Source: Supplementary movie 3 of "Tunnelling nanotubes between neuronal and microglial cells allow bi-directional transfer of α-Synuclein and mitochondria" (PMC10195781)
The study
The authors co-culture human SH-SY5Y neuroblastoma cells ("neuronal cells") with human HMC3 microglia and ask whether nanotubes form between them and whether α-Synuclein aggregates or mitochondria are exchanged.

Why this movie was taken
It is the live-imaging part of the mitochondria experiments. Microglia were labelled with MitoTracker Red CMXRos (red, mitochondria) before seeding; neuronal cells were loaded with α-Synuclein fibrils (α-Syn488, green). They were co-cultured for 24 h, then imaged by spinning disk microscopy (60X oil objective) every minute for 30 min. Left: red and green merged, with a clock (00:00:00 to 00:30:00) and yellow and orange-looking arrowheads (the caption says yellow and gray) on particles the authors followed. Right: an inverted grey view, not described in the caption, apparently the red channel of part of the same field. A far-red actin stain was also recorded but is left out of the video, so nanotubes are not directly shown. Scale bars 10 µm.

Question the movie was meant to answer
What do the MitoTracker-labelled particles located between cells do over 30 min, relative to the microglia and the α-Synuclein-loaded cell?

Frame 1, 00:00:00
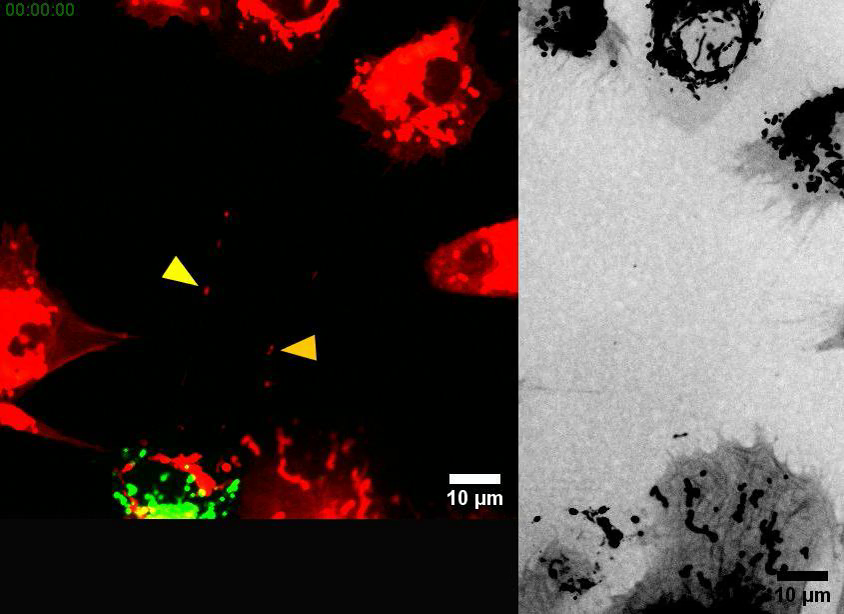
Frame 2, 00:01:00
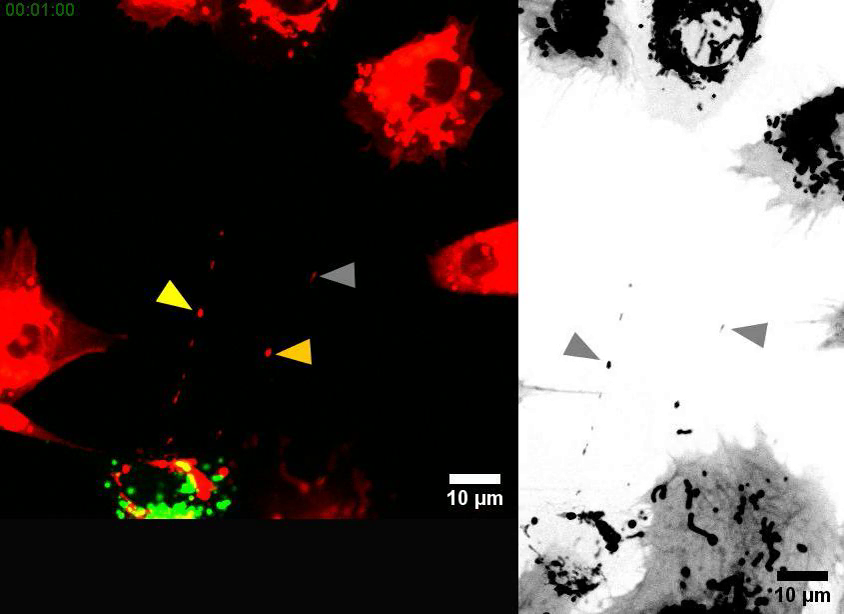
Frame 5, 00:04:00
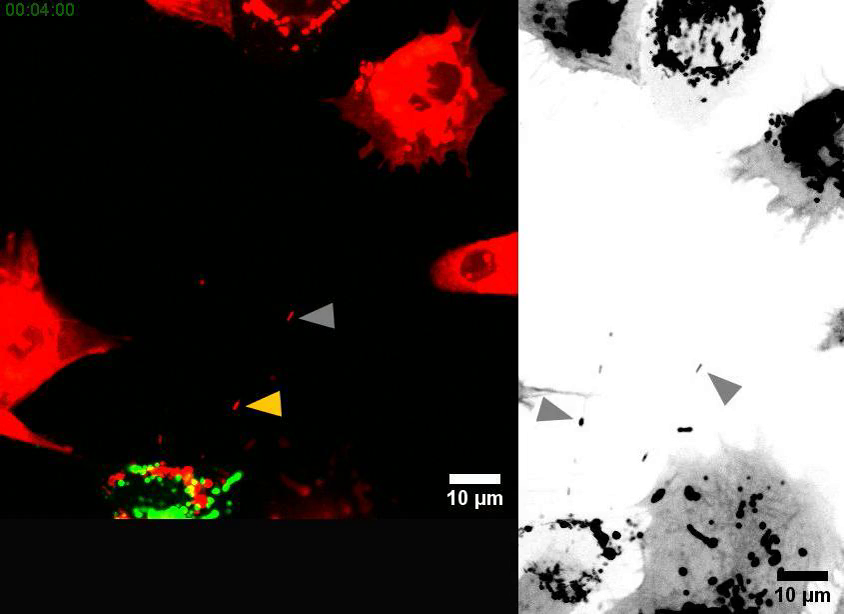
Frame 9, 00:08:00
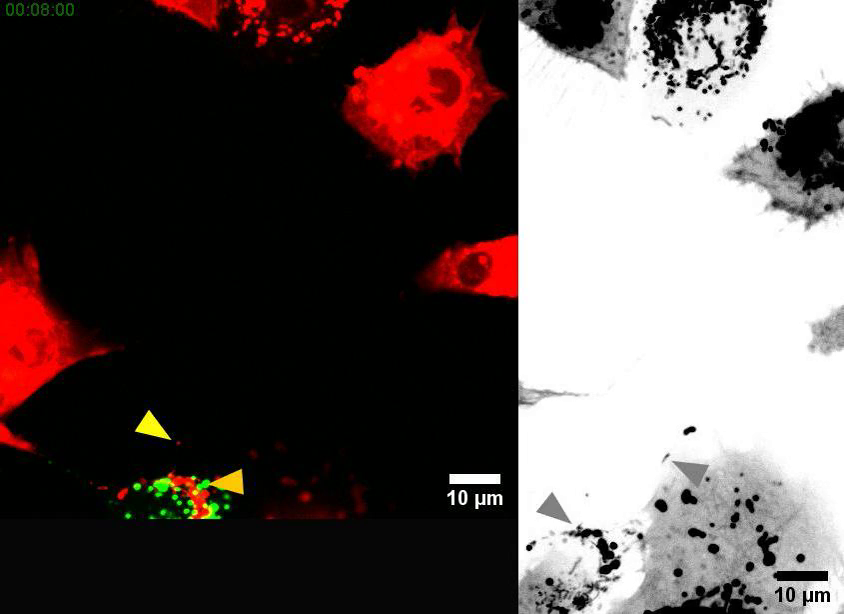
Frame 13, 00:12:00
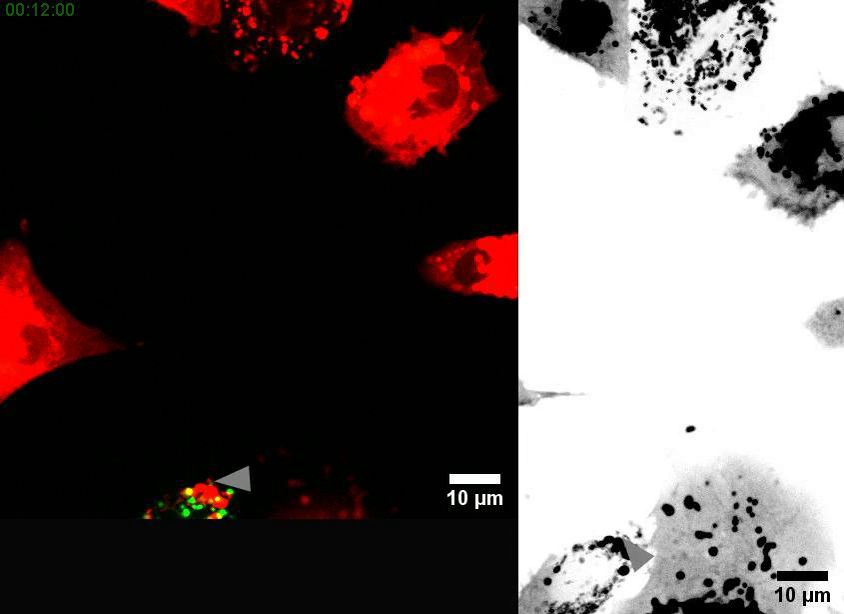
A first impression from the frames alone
Particles in a file advance in shared bursts, yet the spacing between them changes. Seen: members of one file step together, but gaps widen behind the yellow-marked particle and close ahead of it at 1-4 min. A follower closes in while the leader slows near the cell. The two files burst at different minutes. Known: a rigid strand reeled in from one end would keep spacing constant, and fully independent motors would not share bursts. Inference: the pattern suggests a mixed mode, such as an elastic or slackening strand with cargo that slips or is driven locally. The background describes no such mode.

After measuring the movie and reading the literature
Mitochondria between cells surge together as a train
In one movie, mitochondria strung between a microglial cell and a neuron-like cell moved in shared bursts, as if on one carrier, while the spacing between them slowly changed.

The mechanism could not be tested: actin over time, faster frames and inhibitors are missing. What follows is motion in one movie, with two files of particles.

Particles labelled for mitochondria lie between a microglial cell and the α-Synuclein-loaded cell. I tracked them from both panels. In the first file the three rear particles, spread over 15-19 µm, take almost the same step each minute: about 4.2, 1.7, 1.9, 7.7, 2.9 and 8.7 µm. One common step explains 98.8% of the variance. The second file's two particles also move in concert (r 0.86), but its fast minutes fall at other times. A reference cell stays put. Uneven timing or drift would have moved both files together, so the bursts are real and belong to each file: 2 of 2.

Spacing does change. The rear section lengthens by 22% in six minutes, while the section nearest the neuron shortens. The front shortening is secure for frames 2-4 and depends on inferred identities afterwards. I first saw lengthening only in slow minutes; that held for one gap and was not significant in three others, so I do not claim it.

One part of the first reader's case fails. The leader 'slowing' while a follower closes in follows the yellow arrowhead, which probably changes particle at frame 8. The arrowed object there is a rod like the second particle, and its separation from the object behind is that of the rear pair one minute before, 7.42 µm in both frames. On that reading the pair jumped 13.4 µm together.

The simplest account is that each file rides one carrier that advances in jerks and deforms. It could be the nanotube, its actin core or its moving contents. The published still shows the first file on one actin strand that continues past the rear particle. Independent motors are very unlikely for the rear trio; motors sharing a signal remain possible. Against the account, the front lags at every measured step, which simple reeling from the neuron does not predict.

The behaviour is not general in this paper: in movie 4, two mitochondria in one connection do not share steps (r -0.12) and α-Synuclein goes the other way. Movie 2 gave no usable test.

The paper shows the movement but no speeds or spacing. The nearest known work reports one-way, uneven mitochondrial movement in nanotubes; docked mitochondria are established markers of bulk axonal stretch. What is left as new is synchrony within a nanotube file, within a limited search of open papers. Imaging actin and mitochondria every second or two, with bleach marks, would decide.

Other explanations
1. Independent motors on each mitochondrion, about 5%. Against: common step explains 98.8% of the rear trio's variance. For: the front lags and gaps change.
2. Motors sharing an on/off signal, about 15%. Shared timing expected; near-equal step sizes less so. Not excluded at one frame per minute.
3. Flow of tube contents under pressure: a form of collective conveyance that cannot be separated here from strand movement.
4. Strand detached from the microglia and being reeled in: also a form of collective conveyance. For: the file empties without replacements after about frame 10. Against: actin reaches beyond A in the Fig. 5 still, and the front lags.
5. Frame timing, drift or codec, under 5%. Against: two files out of phase, stable reference cell.
6. Spacing change at the front from a fixed tilt in z, about 15%. Against: Y and B cross the same heights without lagging behind A (9.1 against 8.7; 13.4 against 13.4 µm). For: their lateral paths had shifted by 1-3 µm, so it is not a clean test.

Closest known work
Nearest: PMC6341166 (opened): same lab, SH-SY5Y; several MitoTracker puncta cross a TNT one way, mean 0.05 µm/s, non-uniform speed. Same cargo and uneven speed; left as new: step-by-step synchrony within a file, separate rhythms of two files, and spacing changes. 
PMC3823856 (opened): docked mitochondria as fiducial marks of bulk, stretching movement of the axonal cytoskeleton. Same logic; different structure, far slower (1-50 µm/h). 
PMC8960877 (opened): actin twist, buckling and pulling in filopodia and tethers; a possible drive, no mitochondrial trains. 
PMC13578904 (opened, passages): myosin II-independent actin contraction in pulled nanotubes; no mitochondria match. 
PMC6334941 (opened): theory of one particle's mobility in a membrane tube. 
PMC11035862, PMC3302868, PMC5362504: search hits, not opened.

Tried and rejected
Frame-timing artefact: rejected, files out of phase. Stage drift: rejected. Neuron retraction as the drive: edge moves little before frame 9. 'Leader slows, follower closes': rejected as a likely identity switch. Fixed z-tilt: disfavoured, not excluded. 'Stretch only between bursts' as a general rule: not upheld, 1 of 4 gaps. Red trace of the main strand to show detachment: too weak. Movie 2 tracking: failed.

